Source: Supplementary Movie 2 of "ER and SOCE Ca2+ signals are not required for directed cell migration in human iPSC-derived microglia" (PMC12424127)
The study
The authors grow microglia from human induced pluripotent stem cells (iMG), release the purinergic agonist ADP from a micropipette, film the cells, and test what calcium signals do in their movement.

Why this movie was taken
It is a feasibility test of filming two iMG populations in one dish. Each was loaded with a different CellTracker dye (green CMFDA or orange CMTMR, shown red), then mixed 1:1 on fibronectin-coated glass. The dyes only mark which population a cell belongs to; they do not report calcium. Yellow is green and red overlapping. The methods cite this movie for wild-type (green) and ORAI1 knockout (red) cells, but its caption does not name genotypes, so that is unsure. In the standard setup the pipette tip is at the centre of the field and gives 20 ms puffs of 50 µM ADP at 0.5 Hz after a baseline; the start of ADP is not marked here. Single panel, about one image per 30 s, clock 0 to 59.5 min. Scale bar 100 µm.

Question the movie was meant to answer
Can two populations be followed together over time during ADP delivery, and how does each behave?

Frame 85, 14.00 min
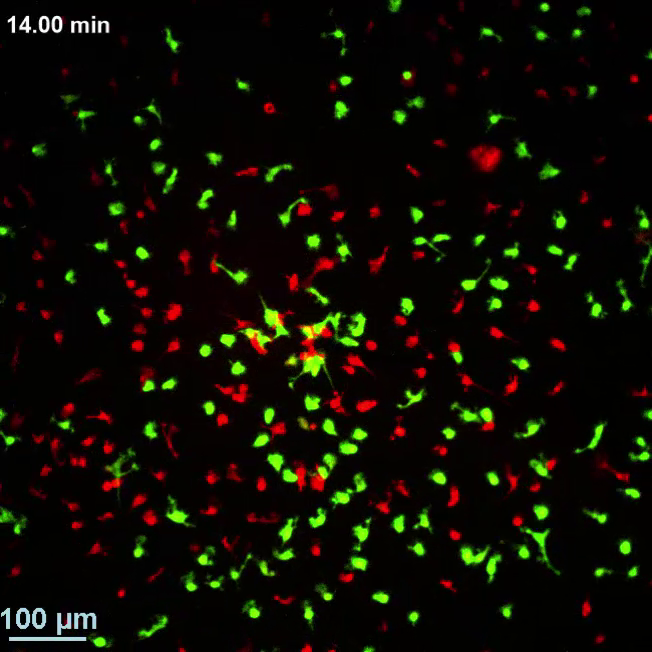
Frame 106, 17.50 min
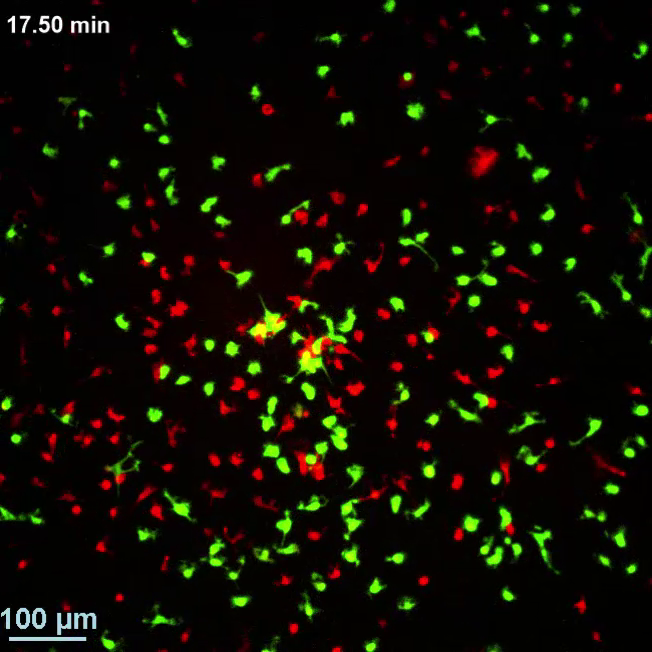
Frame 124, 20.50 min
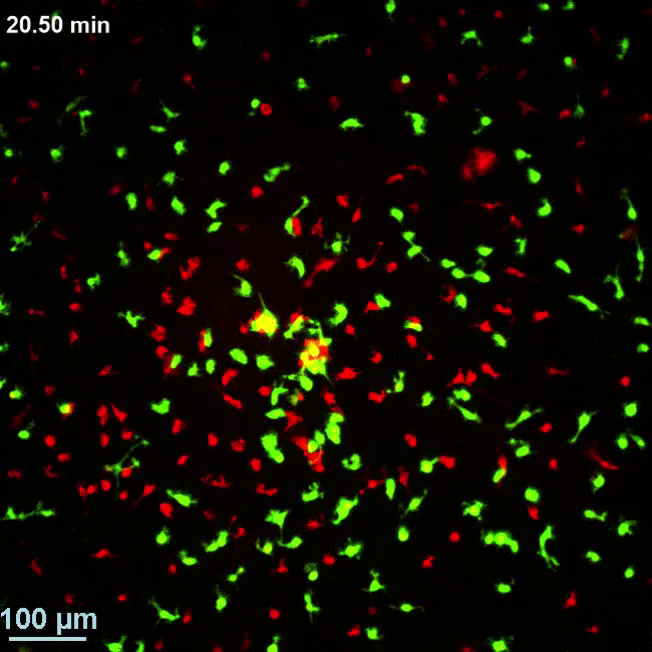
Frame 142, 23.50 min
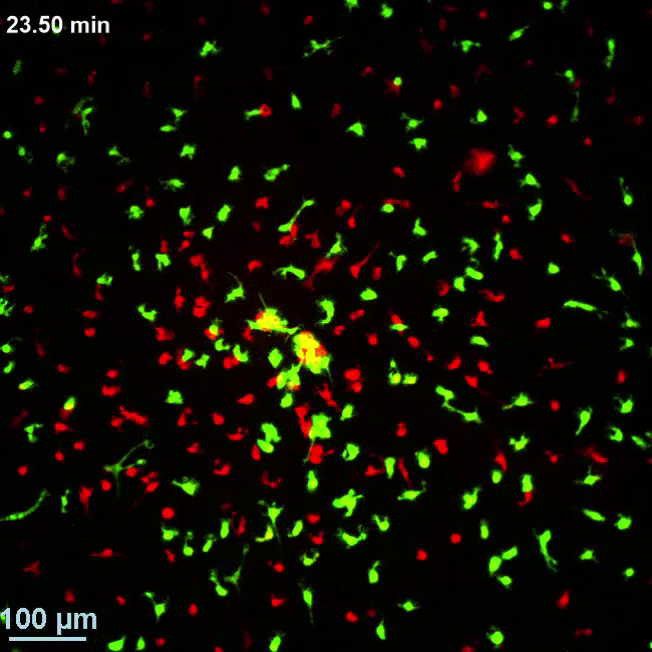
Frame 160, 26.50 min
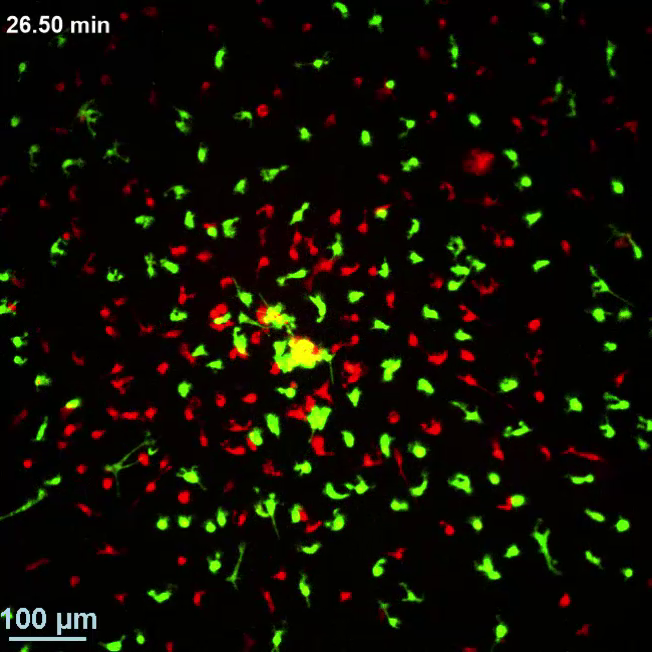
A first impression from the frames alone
A long-anchored microglia extends and selects a process first, then moves its body along it much later. Seen: the body stays put for most of the hour while two processes grow toward the focus. One is dropped near 35 min and the other passes 100 µm. From about 48 min the rear process disappears and the thick body shifts about 60 µm along the surviving process in 11 min. Most neighbours move body and front together. Inference: process guidance and body translocation may be separable steps, like leading-process migration with delayed rear release, rather than the cell being a non-responder. It is one clear cell, and the cause of the delay is unknown.

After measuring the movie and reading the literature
Microglia arm reaches first; body follows much later
In one cell, a human microglial cell kept its body within about 10 µm for some 36 minutes while it grew two arms toward the ADP source and lost one, then moved its body about 60-70 µm along the surviving arm in roughly ten minutes, leaving a thin tail at its old site.

One cell of three long-process green cells followed closely shows the sequence the first reader described. After removing held frames, its body stayed within about 10 µm from 12 to 48 min, net 2.6 µm, some 290 µm from the focus. Two processes grew toward the focus. The lower was gone by 36 min; the upper reached about 148 µm along its path near 42 min. The body then moved inward by 63 µm in the last 11.5 min, at a speed ordinary for this dish. The kymograph shows a late step, though the thickest point is unstable while the body is drawn out. Neighbours moved throughout, so drift does not explain it.

Two details change the interpretation. The rear is not fully released: a side branch vanishes, but a thin tail still ends near the old site in the last frame. 'Delayed body movement' fits better than 'delayed rear release'. Also, a dim red spot lies at the old site in 16 of 23 samples and beside the tail afterwards. The cell may have been stuck to red material; contact and cause are not shown.

Evidence against a general rule is as strong as evidence for it. The lower-left cell sent its front ahead and its body arrived about 20 min later, but front and thick part slid back in between. The lower-right cell grew two processes and stayed near its site. Other cells waited as long without processes, so waiting alone is not distinctive. The other movie, 30 min long, gave no clear case. The automated dwell search lost this cell before its jump, so no frequency can be given.

The source paper treats cells as tracks; Fig. 5, which shows this experiment, and the passages and legends read do not discuss the sequence. The page image of supplementary figure 6 was not viewed. The order is already known: mouse microglia near a lesion keep one leading process, retract others and move their bodies later. Human iPSC-microglia under ADP were described as extending processes or moving, in different cells. What is left as new is one human cell doing both in turn at 30 s resolution with a tail left behind. There is no nuclear, centrosome or adhesion label, so neither the cause of the wait nor the trigger of the move is tested. I judge it a real single example of a known kind, of modest interest.

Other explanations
1. Local tether: the wait reflects attachment to red material or a sticky spot. FOR: red spot at the body site in 16 of 23 samples, beside the tail end afterwards; red cells crowded the site at 0-10 min. AGAINST: the body left while the spot stayed; contact not shown. About 35% as a contributor; compatible with the main reading.
2. Steady movement or drift: excluded.
3. Process of another cell: <5%; continuous in most images with an unbroken front, though red cells cover the tip at 31-36 min.
4. Cytoplasm flow with the nucleus elsewhere: about 15%; no nuclear label. Old site nearly empty at the end argues against.
5. Ordinary delayed responder: FOR: other cells wait without long processes, e.g. green at (627,571), 38 min then 58 µm, and this cell's final speed is ordinary. So only the process-first order is distinctive. About 30% that the wait itself has nothing to do with process choice.
6. ORAI1 or dye effect: not testable with 1 cell.

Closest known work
Nearest, PMC13476746 (opened): in mouse cortex after a laser lesion, migrating microglia form one leading process while retracting the others, and process extension precedes cell-body migration; it cites Smolders 2019 for the polarisation step. Same order and selection. Differs: in vivo, hours, bodies imaged every 4-6 h. Left as new: one human iPSC-microglia cell seen doing this at 30 s resolution, with a tail left at the old site.
PMC8906810 (opened): human iPSC-microglia in uniform ADP; note of 'lack of displacement in cells that extend their process', shown as different cells. Here one cell does both in turn.
PMC9674339 (opened): zebrafish microglia succeed with one branch at a time, linked to the centrosome; about engulfment.
PMC12757058 (opened): competing arms in branched macrophages on patterned networks.
PMC4916329 (opened): microglial processes move with no soma migration.
PMC7490296, PMC11790904 (abstracts only): neurons alternate leading-process extension and soma translocation. PMC3522601 (abstract only): soma translocation in Schwann cells.

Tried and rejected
Steady creep and drift. Process from another cell. Delayed rear release: rejected for this cell, as a tail stays. Phase-correlation drift estimate follows collective motion, discarded. Elongated-object search: 6 persistent green objects, including this cell, the lower-right and the lower-left cell, and 1 red; the others were not all followed. Dwell search: 14 red and 15 green tracks dwelling 20 min or more, several process-free; it split this cell's wait at 37.5 min (a hop within the body) and lost the track at 50.5 min before the jump, so it cannot count dwell-then-go cells, and its other hits include static debris-like spots. SuppMovie1 columns x 276-296 and 325-345: overlapping cells, and a still cell with a moving front. Three targeted searches found no microglia-specific somal-translocation paper beyond those listed; the search covers titles and abstracts only.

